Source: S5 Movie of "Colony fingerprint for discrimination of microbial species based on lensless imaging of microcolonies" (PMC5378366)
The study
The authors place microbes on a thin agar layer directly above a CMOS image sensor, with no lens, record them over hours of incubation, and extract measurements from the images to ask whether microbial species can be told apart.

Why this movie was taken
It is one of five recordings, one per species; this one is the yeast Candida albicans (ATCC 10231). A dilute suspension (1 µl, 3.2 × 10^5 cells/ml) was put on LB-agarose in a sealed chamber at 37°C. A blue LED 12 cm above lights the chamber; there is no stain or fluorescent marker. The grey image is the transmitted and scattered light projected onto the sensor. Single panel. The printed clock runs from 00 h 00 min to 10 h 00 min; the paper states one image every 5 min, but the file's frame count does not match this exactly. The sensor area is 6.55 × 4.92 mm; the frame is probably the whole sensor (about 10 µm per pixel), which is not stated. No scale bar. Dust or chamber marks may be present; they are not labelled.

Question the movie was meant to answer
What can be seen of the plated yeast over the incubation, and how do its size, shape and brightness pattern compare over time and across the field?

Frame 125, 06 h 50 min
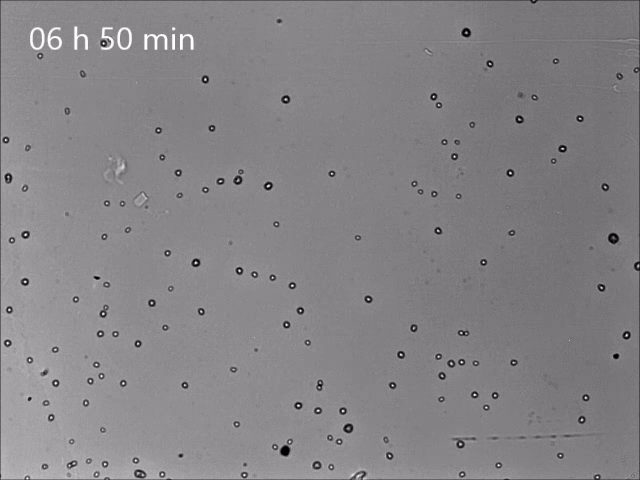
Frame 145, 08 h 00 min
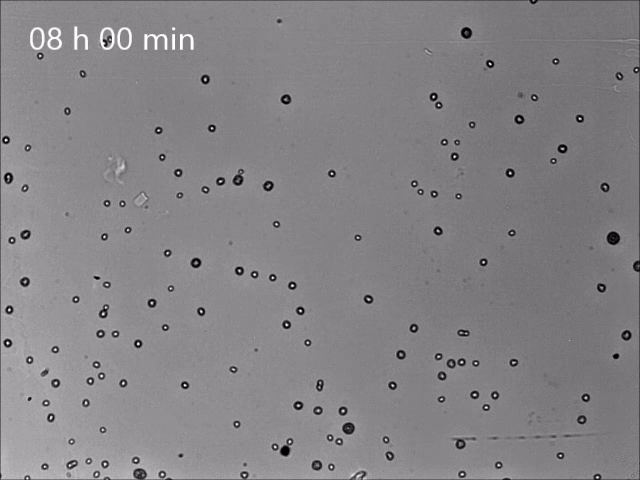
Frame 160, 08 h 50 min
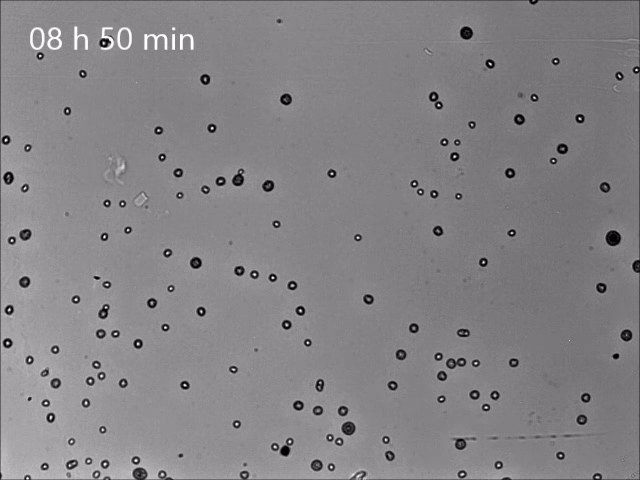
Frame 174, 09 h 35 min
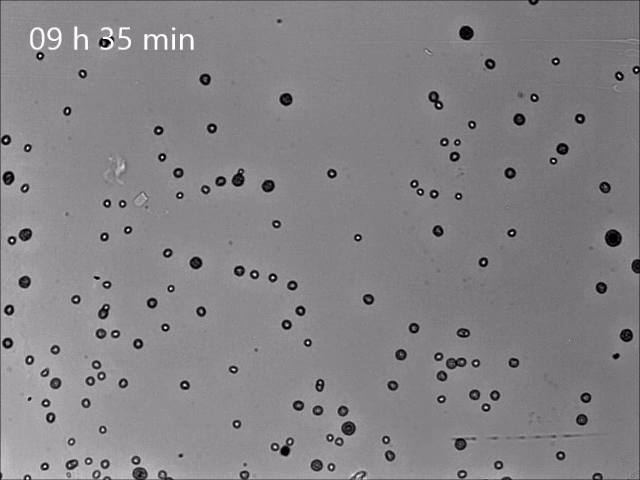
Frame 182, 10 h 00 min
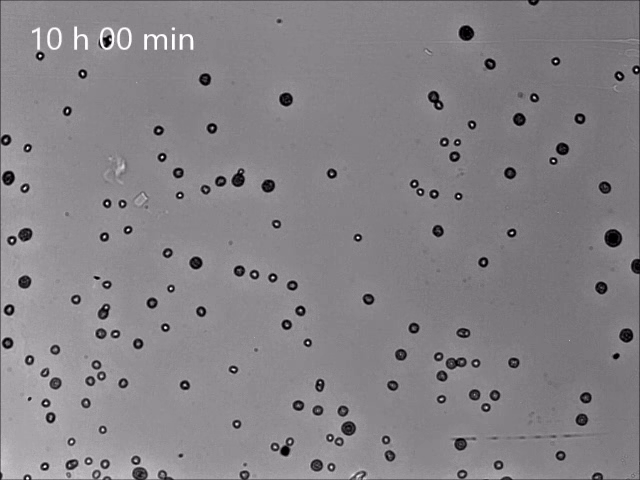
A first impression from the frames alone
Colonies of similar width differ in interior: some become pale, mottled discs, others dark discs or dark rings with a bright centre. Seen: late in the movie a few lower-left and bottom colonies have a grey, grainy interior without one bright focus, while neighbours of comparable width keep a thick dark rim and bright centre, and the largest top and right-edge colonies are nearly black. The notes describe one sequence from ring to dark disc entered at different times; this contrast at matched width is not fully explained by timing. Inference: colonies may differ in thickness or packing, such as a flat sheet against a dome, growth between gel and a surface against growth on the gel, or some invasive or filamentous growth. A regional change in gel thickness could also alter the diffraction pattern, although near neighbours with different interiors argue partly against that alone.

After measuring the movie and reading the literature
Pale yeast colonies reflect size and field position
Yeast colonies low in the picture really are paler than equally wide ones near the top, but centre brightness mostly follows colony size and rim darkness fades smoothly down the field, so no separate kinds of colony are needed; whether uneven light, the chamber or colony thickness causes the fade is untested.

What caused the contrast could not be tested: the movie holds no colony height or gel gap, and uneven background light, the simplest explanation, came out weak here (leave-one-out R2 0.34, against 0.66 for vertical position).

Candida colonies hang between a gel and a cover glass, 1.49 mm above a bare sensor. What is recorded is a diffracted shadow. The reader saw colonies of equal width with different interiors and suggested different thickness, packing or mode of growth.

The contrast is real. Of 50 low colonies with a top colony of matching width, all 50 have a paler rim than the median match. But two regular patterns account for most of it. First, centre brightness follows one course: faint spot, ring with bright focus, dark disc. At the last frame, 103 of 119 colonies lie within 0.1 of a curve in width alone, which explains 93% of the variance. Dark discs and bright-centred rings are mostly stages, and the source shows the early part of this course (S4E). Second, rim darkness fades smoothly down the field, also in 69 isolated colonies (rho 0.83). Matched pairs within 70 px have rims 2.5 times more alike than distant pairs, contrary to the claim about neighbours. One mottled low colony is a merger and another lies on a scratch.

The account is incomplete. Individual residuals persist as colonies grow, neighbouring rim residuals still correlate 0.37 after a linear position fit, and top rims are almost clipped. Crowding adds a little.

On cause, the evidence divides. In the Salmonella movie, 17-21 colonies, rim paleness tracks frame-1 background, before growth (D plus background R2 0.71-0.85 at frames 91-131), but crowding is confounded there. In S. aureus, 30 colonies under flat light, a four-times weaker gradient runs the opposite way. Both show that position matters in this instrument. In Candida, however, background adds only 0.02 to position, and the gradient is absent in single cells and strengthens with growth, as thinner colonies low in the chamber would also predict. I give optics or processing about 45%, chamber-shaped thickness 30%, crowding 10%, distinct colony types 5%.

"Artefact" is therefore my leading label, not a proven cause. The paper measures mean intensity of selected colonies and does not discuss position-dependent shading in the text read; its Candida figures do not plot it. Rotating the chamber on the sensor would separate optics from biology, and confocal height would test thickness. The claim covers one Candida movie only.

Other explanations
A. Chamber-shaped thickness, about 0.30: colonies hang between gel and cover glass (Fig 1), so a tilted gap or liquid film could make low colonies thinner or weaker lenses at equal width. For: gradient appears only as colonies grow, weaker bright focus at the bottom, y beats background. Against: S4 match to pre-growth brightness. No height data; cannot be tested here.
B. Crowding, about 0.10 as main cause: partial rho 0.42 on rim at fixed D and y; 30 px density lifts leave-one-out R2 from 0.68 to 0.75. Against as main cause: 69 isolated colonies still give rho 0.83 with y. In S4 crowding and background are confounded (rho 0.74-0.85).
C. Distinct colony types (flat vs dome, invasion, filaments), about 0.05: persistent per-colony residuals for; single centre course and alike neighbours against. Not excluded for single colonies.
D. Sensor-to-gel distance alone, about 0.05: edge profile and halo radius coincide top and bottom, against a large change; gap not measured.
E. Other, about 0.05. Chance is rejected by permutation.

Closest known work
Nearest: PMC5378366 (source, opened), same ring-to-dark-disc images and mean-intensity parameter. Left as new: the matched-width measurement that shadow depth varies with field position in this one Candida movie, and the size curve of the centre. PMC6163207 (passages read): same device, Staphylococcus, central-intensity parameters, crowding lowers size; passages read do not treat field position. PMC4778909 (passages read): bacterial colony thickness, profile and focusing shape the diffraction pattern; holography, no chamber gradient in passages read. PMC4208374 (passages read): E. coli between glass and agarose go from flat to bulk growth, relevant to rival A; confocal, not lensless shadows.

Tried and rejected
Background light as sufficient cause in this movie: came out against (leave-one-out R2 0.34 vs 0.66 for y). Late arrival at a given D: rank correlation with rim -0.09 to 0.05, though partial -0.07 to -0.32 once x and y are removed. Uniform veil of added light: an inert mark low in the field stays at grey 0. Merged or touching colonies as the whole cause: the gradient holds in 69 isolated colonies. First S2/S4 segmentation returned none because the dark frame edge was filled (a check failed); masked and repeated. Inert speck dark at frame 1 removed. The earlier draft put instrument or image scaling at 0.6; lowered.

